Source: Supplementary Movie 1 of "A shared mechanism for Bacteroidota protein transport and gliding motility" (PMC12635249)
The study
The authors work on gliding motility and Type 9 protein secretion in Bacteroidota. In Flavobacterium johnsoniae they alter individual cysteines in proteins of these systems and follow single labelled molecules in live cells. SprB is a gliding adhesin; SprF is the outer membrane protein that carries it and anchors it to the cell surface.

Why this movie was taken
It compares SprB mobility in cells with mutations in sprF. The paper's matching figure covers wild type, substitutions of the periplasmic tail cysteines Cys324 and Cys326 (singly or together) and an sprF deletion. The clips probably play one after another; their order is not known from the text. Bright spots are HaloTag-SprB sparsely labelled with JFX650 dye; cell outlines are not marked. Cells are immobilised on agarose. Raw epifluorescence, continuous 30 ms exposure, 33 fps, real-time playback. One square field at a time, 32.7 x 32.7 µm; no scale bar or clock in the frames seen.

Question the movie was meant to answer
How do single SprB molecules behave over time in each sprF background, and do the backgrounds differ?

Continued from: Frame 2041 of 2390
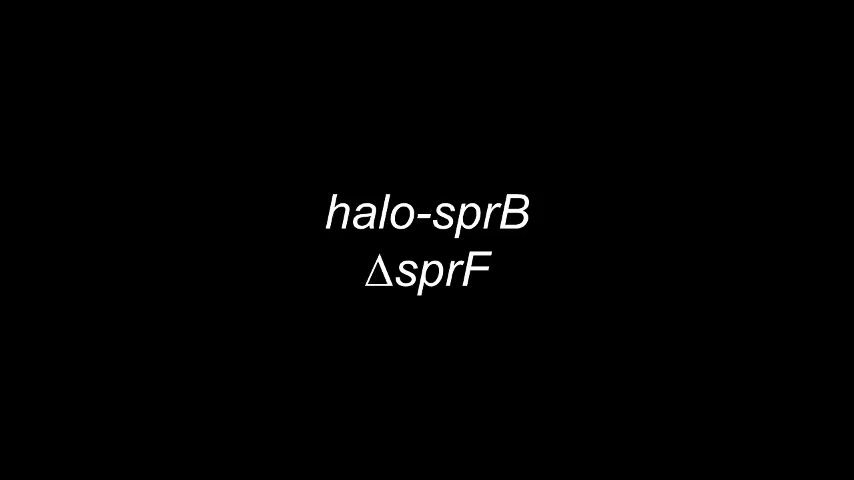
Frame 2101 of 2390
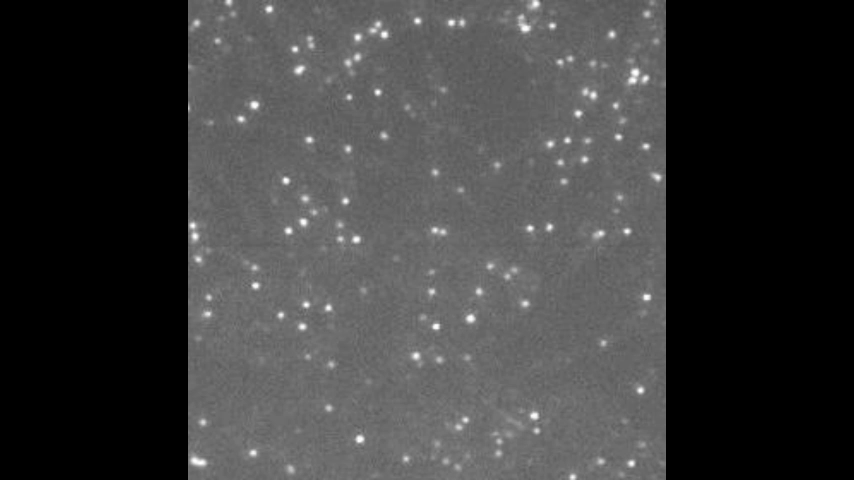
Deleting SprF does not remove SprB from the field. This first ΔsprF view contains roughly 150 discrete HaloTag-SprB foci, so my expectation that they would be scarce was wrong. It does not show better export: uneven haze around the foci suggests a much denser layer of cells, and labelling may differ too. The foci form looser groups and pairs than the rows in the cysteine mutants.

Most foci are compact, so most of this SprB is not diffusing fast enough to smear within 30 ms. Because secretion of SprB is known to need SprF, these molecules may not be on the surface at all: the dye may be reaching SprB that is still in the periplasm, or SprB lodged in the Type 9 export channel. SprB stuck to the agarose, or dye bound nonspecifically, could look similar. In this study's companion clip of cells without GldK, a core part of the export machinery, similar bright compact foci are present, so foci alone do not prove surface display. Motion is the next test: directed runs would mean that SprB can reach the drive without SprF, whereas trapped or unsecreted SprB should hold its place or wander.

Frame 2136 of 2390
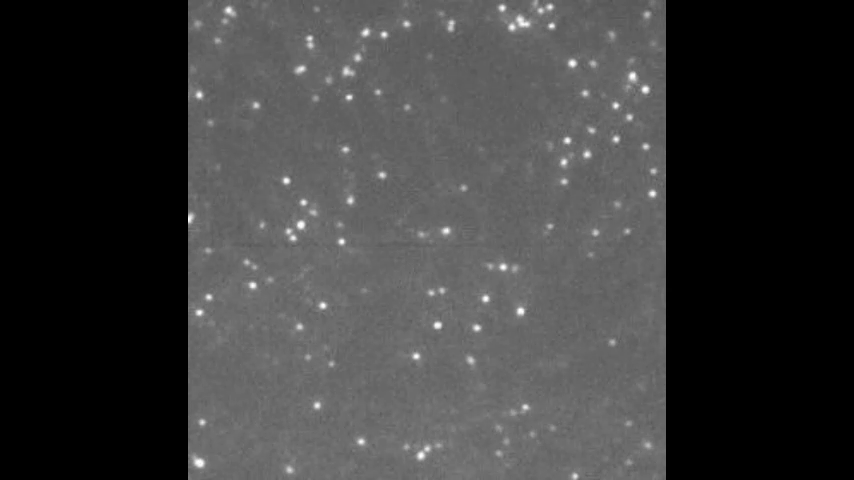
Without SprF, SprB stays visible as a mixture of held and locally mobile molecules. Over about 1 s, roughly two thirds of the foci keep their places, including several in the upper left and right-hand groups, which fits trapped or stuck protein. The rest move, so trapping or sticking cannot explain all of the signal. A lone SprB focus in the lower left shifts about 1.2 µm in half a second, then doubles back more than halfway. A bright one near the centre stays put for most of the interval, then moves about 0.8 µm. The brightest focus in the lower-middle group drifts a similar distance more gradually. Most foci lie over faint rod-shaped haze from a crowd of overlapping cells, so the mobile SprB is probably on or in cells rather than loose in the agarose.

Across the mobile molecules, one step says nothing about the direction of the next. That is wandering rather than propulsion, and no long run is evident. SprB that has not been secreted could diffuse like this inside the envelope; SprB tethered to export machinery that itself diffuses would look similar.

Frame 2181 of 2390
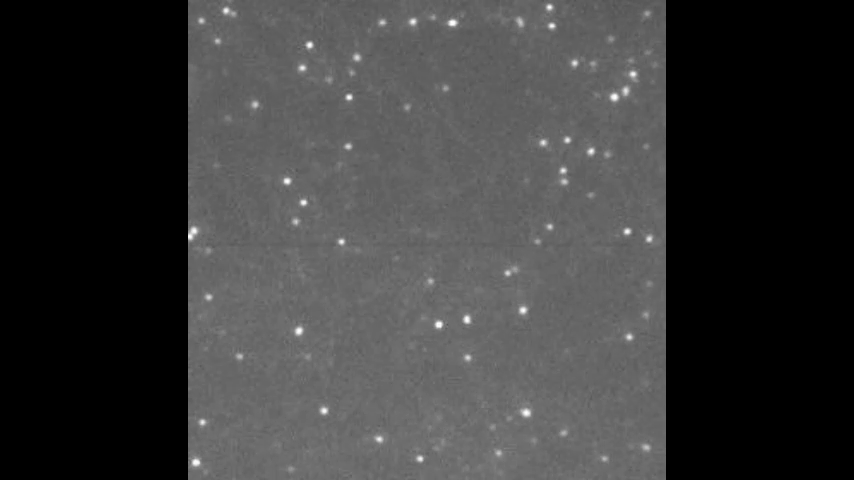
Without SprF, SprB remains a mix of held and wandering molecules, but one travels far enough to look like a run. Over about 1.4 s, a bright focus at the right edge advances about 3.1 µm past a fixed neighbour, averaging 2.3 µm/s. A lone one near the bottom drifts 1.2 µm in one direction. The first matches motor speed, yet its progress is uneven. Among so many foci, diffusion along a narrow cell could occasionally produce one such track.

The rest of the mobile SprB argues for diffusion: successive steps are uncorrelated or tend to backtrack. A bright one near the centre appears to move about 1.2 µm in 0.2 s, faster than the usual motor range, then doubles back and shifts again. Its neighbours on either side stay fixed, as do several SprB foci in the right-hand group while others jitter by fractions of a micrometre. Mobility therefore seems heterogeneous, perhaps reflecting trapped SprB and unsecreted or loosely tethered SprB. The number of visible foci falls by about a quarter, probably through bleaching and defocus, though release remains possible.

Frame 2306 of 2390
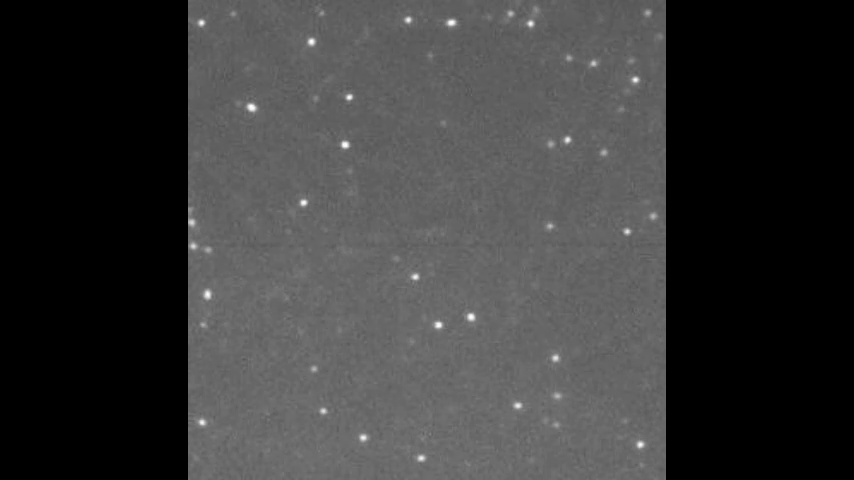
Without SprF, mobile SprB wanders around a small neighbourhood instead of travelling, so propulsion looks unlikely even for the long advance at the right edge. Over 3.8 s, a SprB focus in the lower middle moves to and fro within about 1.2 µm beside a stationary neighbour. One in the left-hand group jumps about 1.6 µm in 0.6 s, then partly returns while two neighbours hold. The right-edge focus lingers for 2.5 s, shifts about 1.4 µm, then falls back. Another at the right drifts about 1.2 µm over 1.9 s before backing up slightly and vanishing. SprB with intact SprF would have covered about 8 µm in this time at motor speed.

Mobile molecules backtrack as often as they continue, which is confined or tethered diffusion, perhaps of unsecreted SprB in the envelope or of SprB held by export machinery. In the companion clip of cells without GldK, SprB wanders in the same undirected way, which supports a molecule that never reached the drive. Other foci keep their places throughout, as trapped or stuck SprB would. Roughly a third of foci disappear, probably mainly by bleaching; release is not excluded.

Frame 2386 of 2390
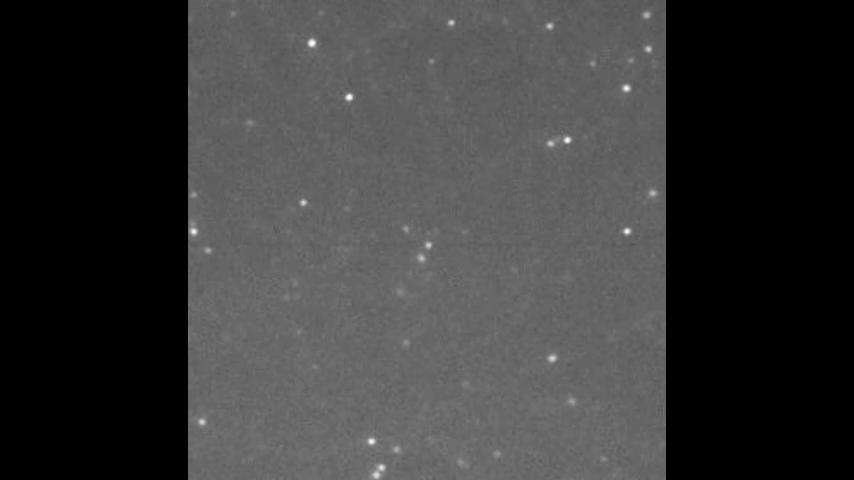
Without SprF, SprB ends the movie as it began the clip: mostly held, with a minority wandering over a micrometre or two. Over 2.4 s, several SprB foci in the upper left, the close pair at the upper right and the lone one below it keep their places. One near the top edge holds for 0.8 s, shifts about 1 µm within roughly half a second, then nearly stops. Another near the centre drifts about 1.5 µm in a little over 1 s along a bent path. Chance diffusion explains both, since the mobile molecules together show no preferred heading.

The hold-move-hold step shows that a single short shift is weak evidence for motor access. The cysteine mutants are different because some of their molecules ran straight for 3-5 µm past stalled neighbours; nothing like that repeated shuttling is seen without SprF.

Across the movie, SprB with intact SprF circulates on most cells, the cysteine mutants stall most SprB but let a few molecules run, and ΔsprF shows only undirected movement. Anchored SprB thus probably needs both tail cysteines for reliable coupling to the drive; whether they form a disulfide remains untested here.

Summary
*F. johnsoniae* secretes the adhesin SprB through the Type 9 system, and SprF anchors it. Earlier work has GldL-GldM motors driving it around a closed helical loop. In the opening clip (about 2-15 s), labelled halo-sprB alone and so with intact SprF, SprB circulates from end to end on about a dozen fixed cells at about 2 µm/s. One isolated molecule crosses its 4.9 µm path in 2.2 s again and again, weaving from side to side as it winds around the cell.

SprF C324A (cells until about 31 s) still displays SprB in rows, but most is stalled; three molecules shuttle end to end throughout at 2-3 µm/s, two of them past stalled neighbours. C326A (33-46 s) also stalls most SprB; in one cell a parked molecule starts up, makes several crossings of up to 4 µm, and SprB there parks again. Removing both cysteines (48-62 s) does not restore movement: most SprB holds its place, with rare runs of about 3 µm and shorter steps.

Without SprF (64-72 s), about 150 foci fade over a dense layer of cells. About two thirds are held; the rest wander without direction. The cysteines therefore seem dispensable for surface display but important for reliable coupling to the drive.

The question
The movie answers it. The backgrounds clearly differ: directed movement fills roughly half of the time SprB is followed with intact SprF (frames 61-509), but about 4% in C324A (573-1017), 1% in C326A (1081-1529) and under 1% in the double mutant (1593-2037). ΔsprF (2101-2389) gives held plus undirected SprB, with one 3.1 µm advance by frame 2181 that is not sustained.

C324A runners stay engaged for the whole clip, whereas those in C326A and the double mutant start and stop. With one field per strain and only a few runners, this may reflect the cells chosen rather than the alleles. The movie cannot show whether the cysteines form a disulfide, or which ΔsprF foci are outside the cell.

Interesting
1. Running and stalled SprB share single rows, probably single cells, in C324A, C326A and the double mutant. The motors therefore work, and the defect lies in each molecule's attachment to them. I am confident of the runs, less so of the cause. Tracking in outlined cells with and without a proton-motive-force uncoupler would test whether all runs are motor-driven.

2. SprB in ΔsprF wanders undirected, as it does in the study's clip of cells lacking the export protein GldK. It may therefore be unsecreted SprB labelled inside the envelope, rather than SprB on the surface. Confidence in the motion is high, in its location low. A membrane-impermeant dye, protease accessibility and an untagged dye control would separate these.

3. Stalled SprB lies along rows up to several micrometres long in the cysteine mutants. Because parked molecules can start, run and stop again, rows could form by SprB dropping off the drive along its track; export sites spread along the cell could also do it. Pulse-labelling new SprB and mapping where it first appears and stops would distinguish them.

